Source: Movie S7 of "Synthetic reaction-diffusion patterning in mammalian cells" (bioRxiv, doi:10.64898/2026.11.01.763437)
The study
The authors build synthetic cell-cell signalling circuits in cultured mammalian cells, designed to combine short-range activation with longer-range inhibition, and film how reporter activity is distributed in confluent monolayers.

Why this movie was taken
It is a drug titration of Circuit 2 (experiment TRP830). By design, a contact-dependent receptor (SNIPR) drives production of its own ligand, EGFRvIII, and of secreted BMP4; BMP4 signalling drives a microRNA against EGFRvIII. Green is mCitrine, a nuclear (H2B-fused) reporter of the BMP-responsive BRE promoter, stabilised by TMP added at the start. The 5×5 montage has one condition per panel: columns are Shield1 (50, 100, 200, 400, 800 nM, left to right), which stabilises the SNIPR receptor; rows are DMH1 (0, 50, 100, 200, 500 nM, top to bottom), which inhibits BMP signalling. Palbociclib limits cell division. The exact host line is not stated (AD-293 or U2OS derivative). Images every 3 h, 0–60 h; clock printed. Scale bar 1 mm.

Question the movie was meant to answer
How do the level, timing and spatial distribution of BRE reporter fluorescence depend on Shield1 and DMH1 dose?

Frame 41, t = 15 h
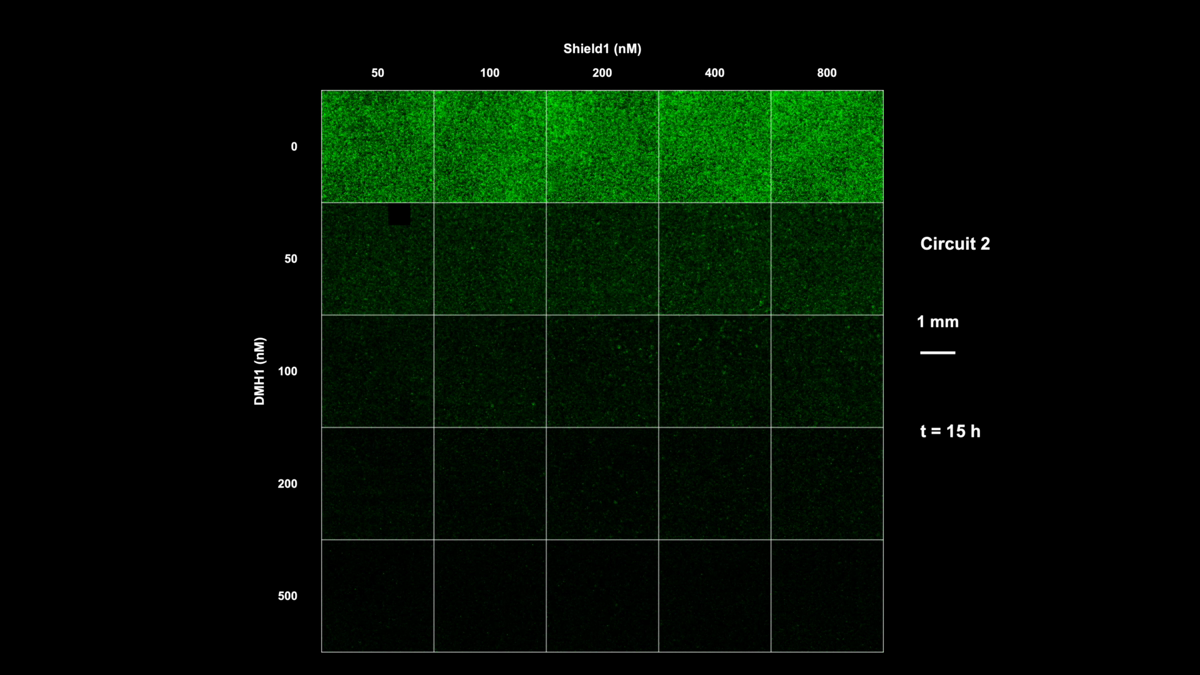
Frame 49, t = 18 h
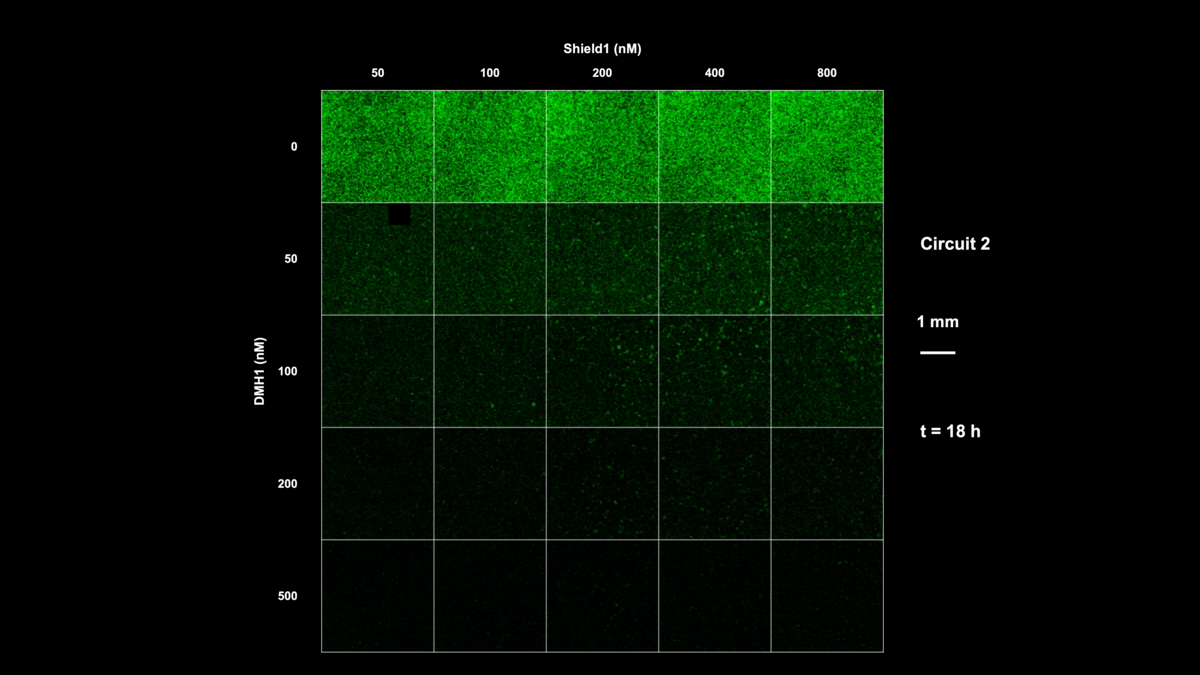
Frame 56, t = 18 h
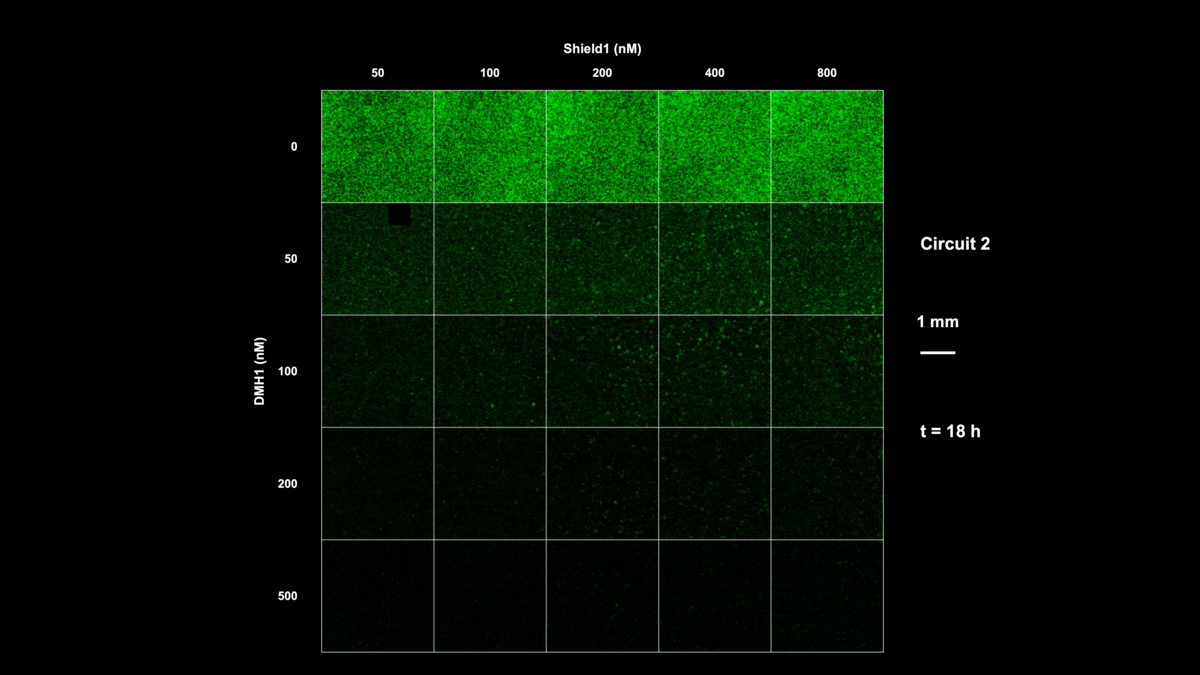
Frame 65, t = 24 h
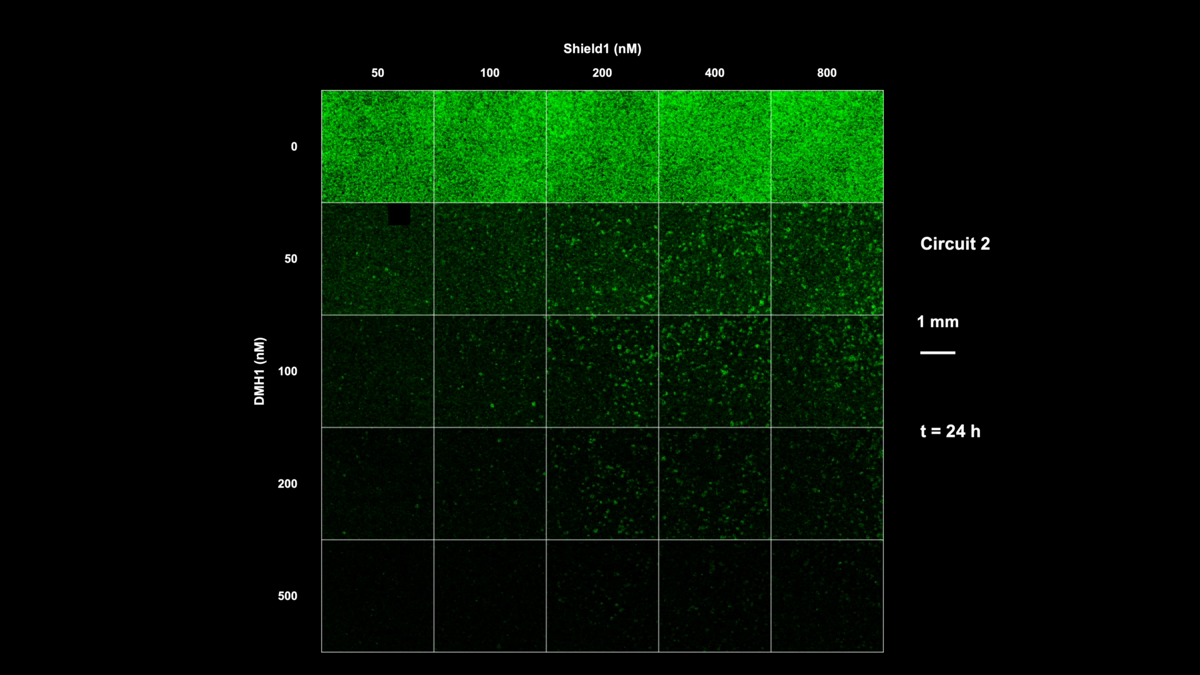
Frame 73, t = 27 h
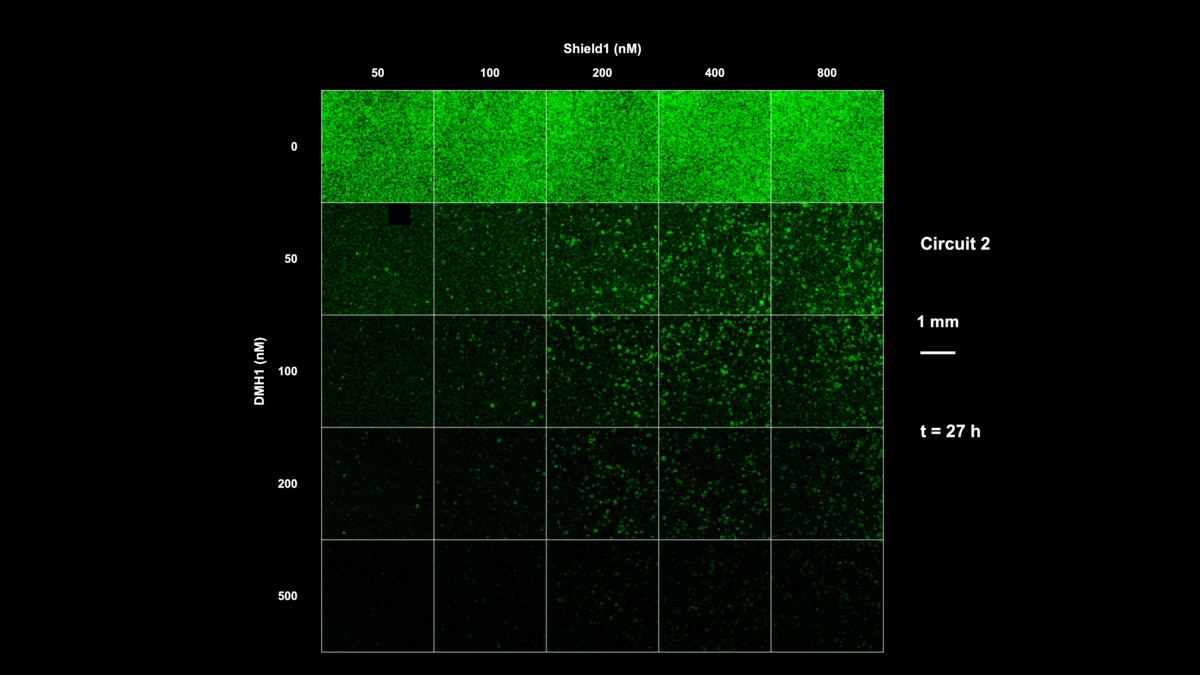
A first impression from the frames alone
The highest receptor dose ignites later but ends with the most spread. Seen: at 15-18 h wells at 800 nM Shield1 hold fewer and fainter foci than wells at 400 nM, in three DMH1 rows, but by 60 h they cover more area. More receptor would be expected to ignite sooner. Established: in Notch systems ligand can act in cis on receptor in the same cell. Inference: abundant SNIPR may sequester EGFRvIII in the same cell and delay ignition, then aid spread once ligand is plentiful. Alternatives are a higher background hiding early foci, density differences between wells or a plate-column effect.

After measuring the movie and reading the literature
Higher receptor dose: no clear ignition delay
In a synthetic signalling circuit the highest receptor-stabilising dose ended with more active area in 4 of 4 inhibitor rows, but its late start was repeatable by measurement in only 2 of 4 single-well pairs, was about 1.3 hours (less than the 3-hour frame spacing), and came mostly from the left of wells that were uneven.

The circuit ignites when a cell's SNIPR meets EGFRvIII on a neighbour. Shield1 stabilises the receptor, so more Shield1 should ignite sooner. The first reader saw the reverse between 400 and 800 nM, with more spread at the end, and suggested that abundant receptor traps ligand in the same cell. The tests this needs, replicate randomised wells, cell density and the activator channel, cannot be run: there is one well per dose and only the BRE reporter.

The end state holds in 4 of 4 well pairs: 72-90% of the area is active at 800 nM against 54-76% at 400 nM. Part is a diffuse rise. The paper states that domain number and area grow with Shield1 and approach saturation; fig. S13 shows the endpoint.

The late start is partly there. Across 15 threshold settings it is consistent in 2 of 4 pairs, DMH1 100 and 200 nM, at 1.3-1.4 h; it is 0.1 and 0.5 h in the other two. Frames are 3 h apart. At 15 h fewer foci have risen at 800 nM in three rows (14-17 against 20-38); by 18 h counts are nearly equal, unless the threshold is scaled to the brighter background, when 800 nM stays lower in 4 of 4. The same kind of measure finds the clear delay at 100 nM in 4 of 4 rows.

The lag is uneven in space. Left halves lag by 0.1-4.5 h, right halves by -1.0 to 0.5 h, and the left is later than the right in 12 of 12 wells at 200-800 nM. Inside each 800 nM well this slope exceeds the dose lag, though in the 400 nM wells it is small. Cis-inhibition is expected to act throughout a well (inference). The slope is not a general imaging fault, since Movie S5 lacks it; its cause is untested. Brightness is graded across columns in the first frame, about an hour after induction, which suggests density, scan order or position (inference).

A circuit-based rival remains: early BMP4 raising the microRNA. Brighter early blocks ignite less within wells (-0.49; -0.43 by another estimator), but this falls to -0.16 without row and column trends.

Best reading, about 0.6: onset levels off above about 200 nM, spread keeps growing, and uneven wells with brighter background make most of the apparent delay. A true delay of 1-2 h is not excluded.

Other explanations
1. Tonic BMP4 and microRNA from more receptor delay ignition. For: higher early background at 800; within wells brighter early blocks ignite less, Spearman -0.49, -0.43 with a separate estimator; BMP4 lowers UAS output in fig. S4B. Against: falls to -0.16 after removing row and column trends, and DMH1 does not remove the lag in order. In S6 early green correlates positively with red area (0.53-0.67), though bleed-through or illumination could do that. Blocks are spatially correlated, so p values are not given. About 0.15.

2. Cis-inhibition by abundant SNIPR. For: established for Notch-Delta; at DMH1 200 the 5% times are ordered 19.0, 19.2, 20.9 h for 200, 400, 800. Against: it should act throughout a well, yet right halves differ by -1.0 to 0.5 h; the lag is near zero at DMH1 50. Its needed tests (receptor-only cells with senders, cis-ligand levels, UAS channel) cannot be run. About 0.05.

3. Density alone. Cannot be measured in S7. In S6 nuclear counts relate weakly to red area (0.14-0.34). Included in the preferred explanation.

4. Off-target effect of 800 nM Shield1: no evidence either way, about 0.05. Remainder unknown, about 0.15.

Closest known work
Nearest opened: PMC13232235 (passages read). Same: synNotch juxtacrine self-activation with a secreted inhibitor, spontaneous foci that become finite domains. Differs: anti-GFP synNotch and nanobody inhibitor; no titration of receptor abundance against ignition time in the passages found; not read in full. Left as new: only the possible slower ignition at the top receptor dose, which is not established here.
PMC6345567 (passages read): cis-activation of native Notch, noting prior work on cis-inhibition; native receptor, no patterning circuit of this kind.
PMC9594772 (opened; no match for 'cis'): synNotch compared with native Notch.
PMC3111533 (abstract only): model of mutual cis-inactivation of Notch and Delta.
PMC11839477 (abstract only): SNIPRs for soluble ligands.
The growth of spread with Shield1 and its saturation are stated in the source paper.

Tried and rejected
Fixed local-contrast counts: dominated at first by bright specks present at 6 h (26 at 800 vs 9 at 400 nM, DMH1 200), so rise over own baseline was used. Noise-scaled counts show a larger deficit at DMH1 100 (9 vs 31 foci at 18 h) but penalise brighter wells; this result goes against my reading. Saturation: early 99th percentiles at DMH1 50 are far below 255. A general left-right imaging bias: rejected, since S5 shows none. Block p values are within-well and cannot replace replicate wells.

